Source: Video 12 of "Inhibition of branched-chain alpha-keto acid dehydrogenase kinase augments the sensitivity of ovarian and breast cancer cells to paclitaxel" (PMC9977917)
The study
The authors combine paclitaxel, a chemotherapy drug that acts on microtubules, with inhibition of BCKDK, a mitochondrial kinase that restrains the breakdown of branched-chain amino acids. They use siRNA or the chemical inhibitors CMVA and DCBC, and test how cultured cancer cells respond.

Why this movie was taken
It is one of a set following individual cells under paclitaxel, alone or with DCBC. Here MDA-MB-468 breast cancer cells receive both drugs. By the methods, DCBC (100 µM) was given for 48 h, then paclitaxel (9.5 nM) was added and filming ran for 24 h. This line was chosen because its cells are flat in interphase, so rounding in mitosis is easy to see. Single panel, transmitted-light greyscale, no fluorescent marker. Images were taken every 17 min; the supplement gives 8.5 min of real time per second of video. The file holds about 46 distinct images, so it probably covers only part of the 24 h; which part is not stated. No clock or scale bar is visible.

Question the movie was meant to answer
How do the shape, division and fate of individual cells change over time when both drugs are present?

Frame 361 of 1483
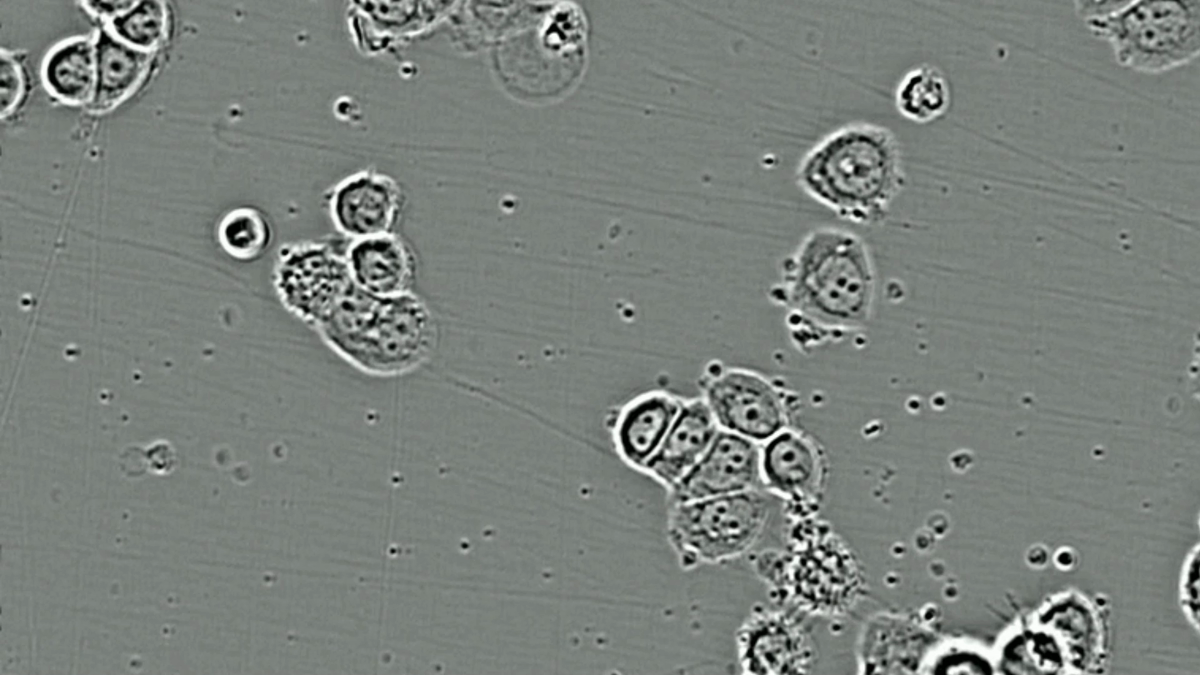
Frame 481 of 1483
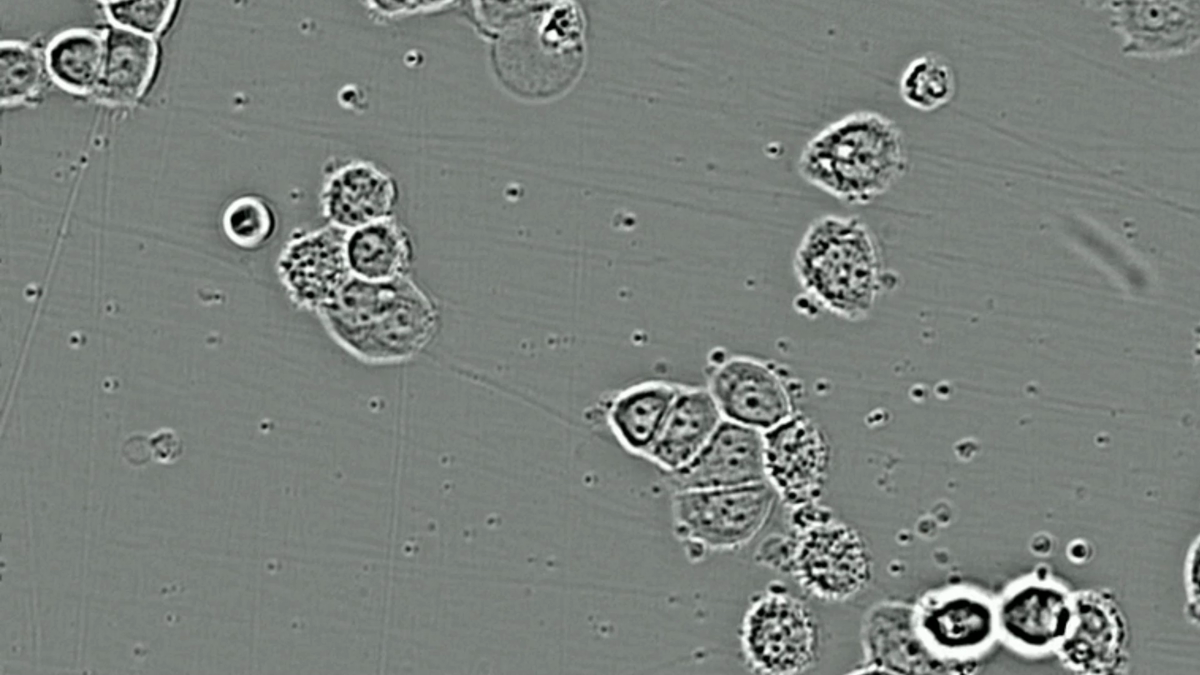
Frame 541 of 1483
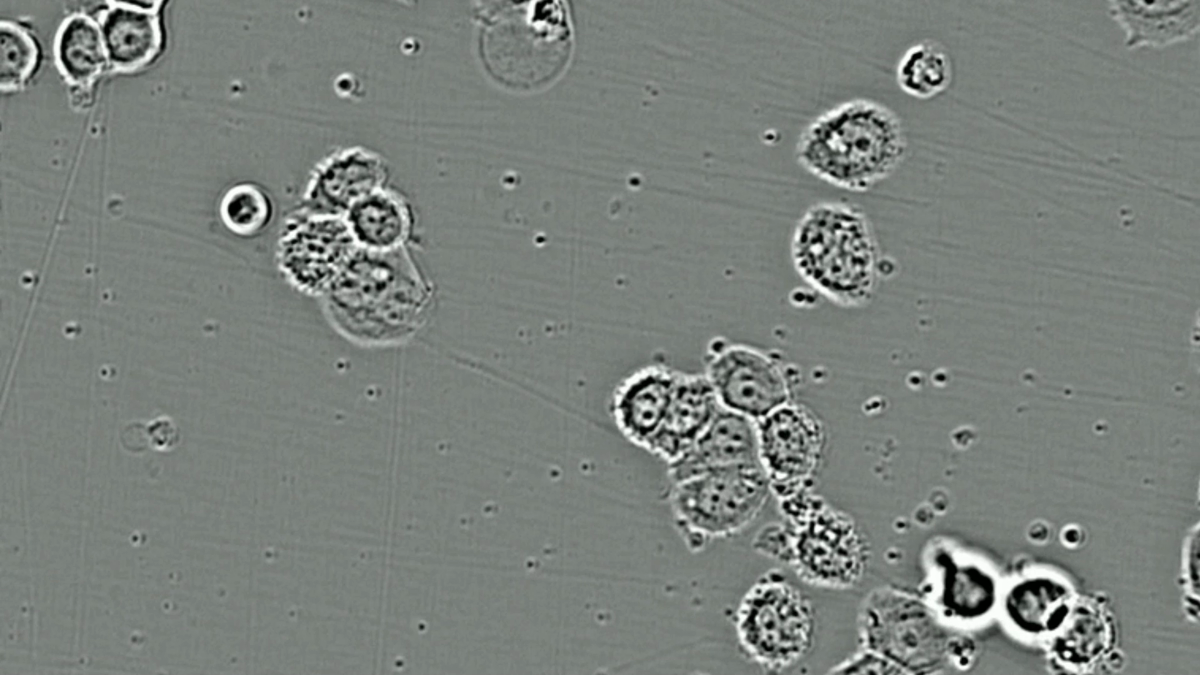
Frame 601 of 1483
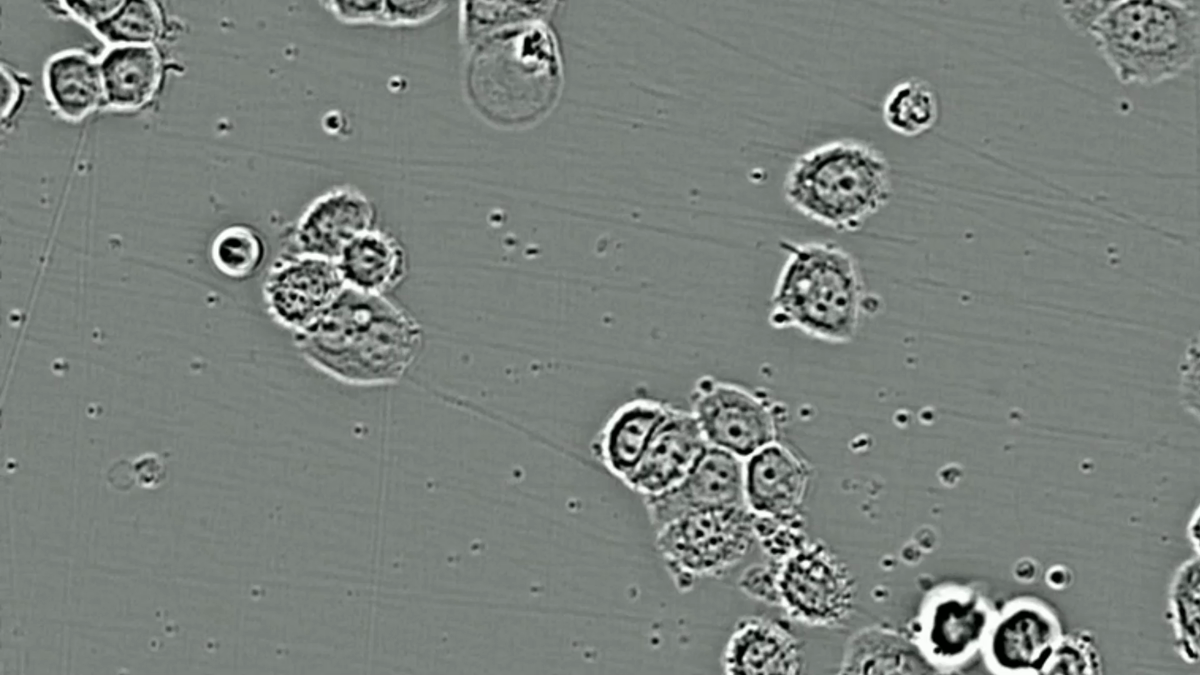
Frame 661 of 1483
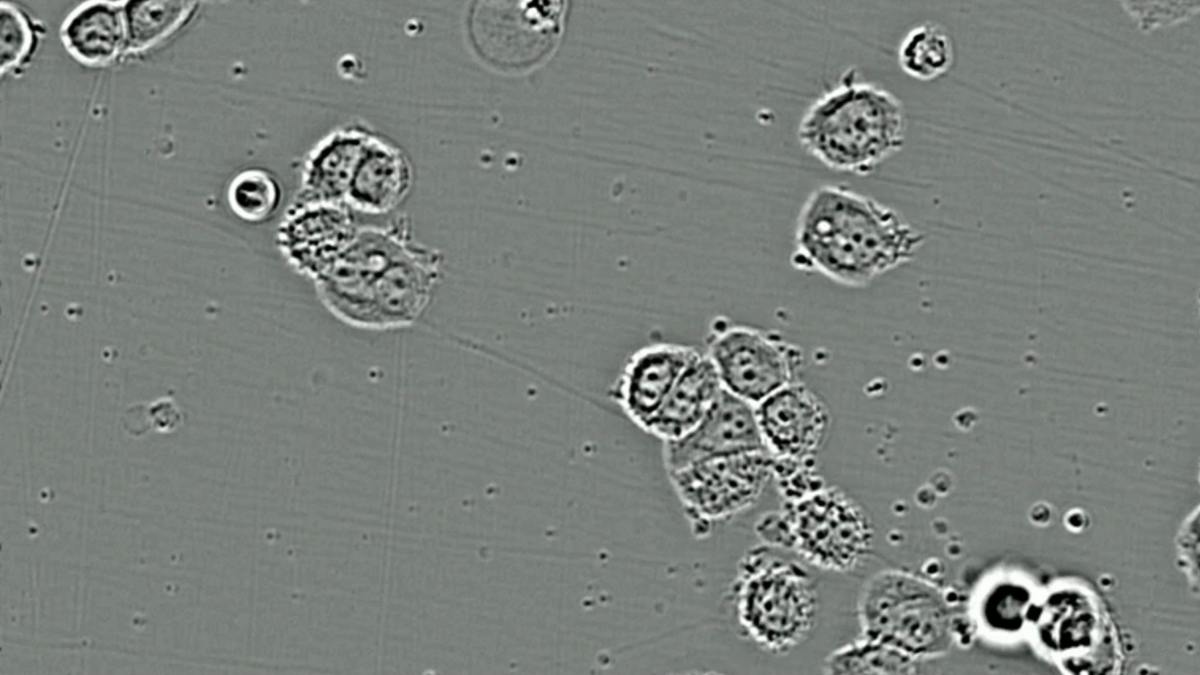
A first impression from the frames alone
Interphase cells switch repeatedly and asynchronously between a smooth and a knobbly surface. Seen: the island's right cell is smooth through 453, coarse at 481-541, smooth at 601, coarse at 841-901, smooth at 988-1021, coarse at 1081, smooth at 1141-1235 and coarse at 1261 onward, with the nucleolus visible again in smooth phases. Touching cells take opposite states in the same image, so focus alone cannot explain it. Inference: a cell-autonomous excitable or oscillatory cortex, perhaps Rho/ROCK pulses boosted when microtubule perturbation changes GEF-H1 release, although stabilised microtubules would be expected to retain GEF-H1. Sampling every 17 min may alias a faster rhythm. The notes describe the cycling but not its cause.

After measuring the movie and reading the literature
Some flat cancer cells intermittently turn knobbly
In one movie of breast cancer cells given paclitaxel and DCBC, 3 of 7 tracked flat cells turned knobbly and smooth again several times in about 7 hours, often out of step with each other, but there is no untreated movie and the images are too far apart to show a rhythm or a cause.

No untreated or DCBC-only movie is available, and no marker of membrane, actin, RhoA or death was used. Cause and drug dependence are therefore untested.

What is seen: in one film, 3 of 7 tracked attached cells alternate between a smooth face with clear nucleoli and a face and rim covered in knobs. Over 25 real images, about 7 h, I count 7 switches in the right island cell, 10 in the bottom island cell and at least 5 in the lower isolated cell. The first reader missed that the right cell is also knobbly at 661-781. A fourth cell, below the island, stays knobbly for about 5 h, then is flat and smooth. Top and centre cells stay mostly smooth.

Focus drift is real and spoiled my first measure. Counting dark spots agrees with the eye within a cell, and still does after focus is regressed out (AUC 0.84 to 1.00). Pairs of the three switchers are in opposite states in 9 of 24, 9 of 21 and 10 of 20 images. Focus alone cannot do that. But scoring was unblinded, and spot-count variance does not separate switching cells from the mostly smooth top cell.

No rhythm can be claimed. Lag-1 autocorrelation matches shuffled order. The right cell switches less often than chance (p=0.02, uncorrected), the other two do not. Switching may be faster than 17 min.

The likeliest biology is reversible blebbing or ruffling of partly retracted cells. The area trend is weak (p=0.055). In the left cluster, knobbly cells later fragment, so early or abortive death remains a rival. Paclitaxel can raise GEF-H1/RhoA/ROCK contractility in another line, which answers one doubt of the first reader without showing that it acts here. In gastric cells a high dose gave no reported blebs.

A clear repeat occurs in one cell of one other both-drug movie, where the spot count disagrees with the eye. With paclitaxel alone both states occur but repeated switching is not clear. Cells examined in another both-drug movie do not show it, and one movie is unclear.

The source text passages, Figs 5, 6, S7, S19 and the MDA-MB-468 fate-map composite score shape and fate, not surface texture. The nearest opened work reports uneven, reversible blebbing in HT1080. What remains new is a small description: repeated switching by three cells. Filming untreated, single-drug and combined wells every 10-30 s, with a ROCK inhibitor and a death marker, would decide.

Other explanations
1. Focus or stage drift as sole cause (about 5%). For: focus varies, spoiled the first metric and explains 27% of spot variance in the upper isolated cell. Against: opposite states in the same image, and eye/spot agreement survives focus removal.
2. Oscillator or excitable RhoA pulses (about 10%). For: GEF-H1-dependent Rho pulses exist (PMC7710677); the right cell switches less often than shuffled order (p=0.02, 1 of 3 cells). Against: no lag-1 structure, 2 of 3 cells look random; published pulses are local and filmed at 20 frames/min, so 17 min sampling cannot test them.
3. Early or abortive apoptosis (about 15%). For: knobbly cells in the left cluster later fragment, and the authors read fragmentation as consistent with apoptosis. Against: three cells smooth out repeatedly with clear nucleoli. No death marker, and fate after the film is unknown.
4. Intracellular vesicles. For: bright vacuoles present. Against: vacuoles persist through changes and the rim roughens too. Not excluded without a membrane marker.
5. Effect of the drug combination. Untestable here: no untreated or DCBC-only movie; both surface states occur with paclitaxel alone.

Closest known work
Nearest opened: PMC10778383, 0-5% of untreated HT1080 cells bleb spontaneously, cells in one dish differ, and induced blebbing reverses on washout. Same: reversible, uneven blebbing. Left as new: repeated switching by single attached MDA-MB-468 cells without washout, seen in 3 cells.
PMC13559774 (opened): paclitaxel activates GEF-H1/RhoA/ROCK/myosin II. Same drug; no repeated switching in the passages read.
PMC7710677 (opened): GEF-H1-dependent Rho pulses after nocodazole. Pulsatile, but local, fast and another drug and line.
PMC3522013 (opened): vincristine gives non-apoptotic blebs; 15 uM paclitaxel reduced protrusions with no blebs reported. Counts against a general taxane effect.
PMC3206950 (opened): non-apoptotic interphase blebbing after fresh serum in COLO 320DM; large blebs.
PMC4632591 (abstract only): blebbing described as oscillatory growth and retraction of individual blebs.
PMC9016622 (abstract only): thrombin-induced dynamic blebbing in MDA-MB-231.

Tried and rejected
Band-pass standard deviation as texture measure (nucleoli and focus). Spot-count variance as a detector of switching cells: failed, the mostly smooth top cell varies as much as the right cell. Period: lag-1 autocorrelation no different from shuffled order; runs test positive in only 1 of 3 cells. Area link: weak, clipped outlines. Spot density in other movies: did not follow the eye. Cannot be run: blinded second scoring, z-stack, untreated or DCBC-only comparison, membrane, actin, RhoA or death markers.

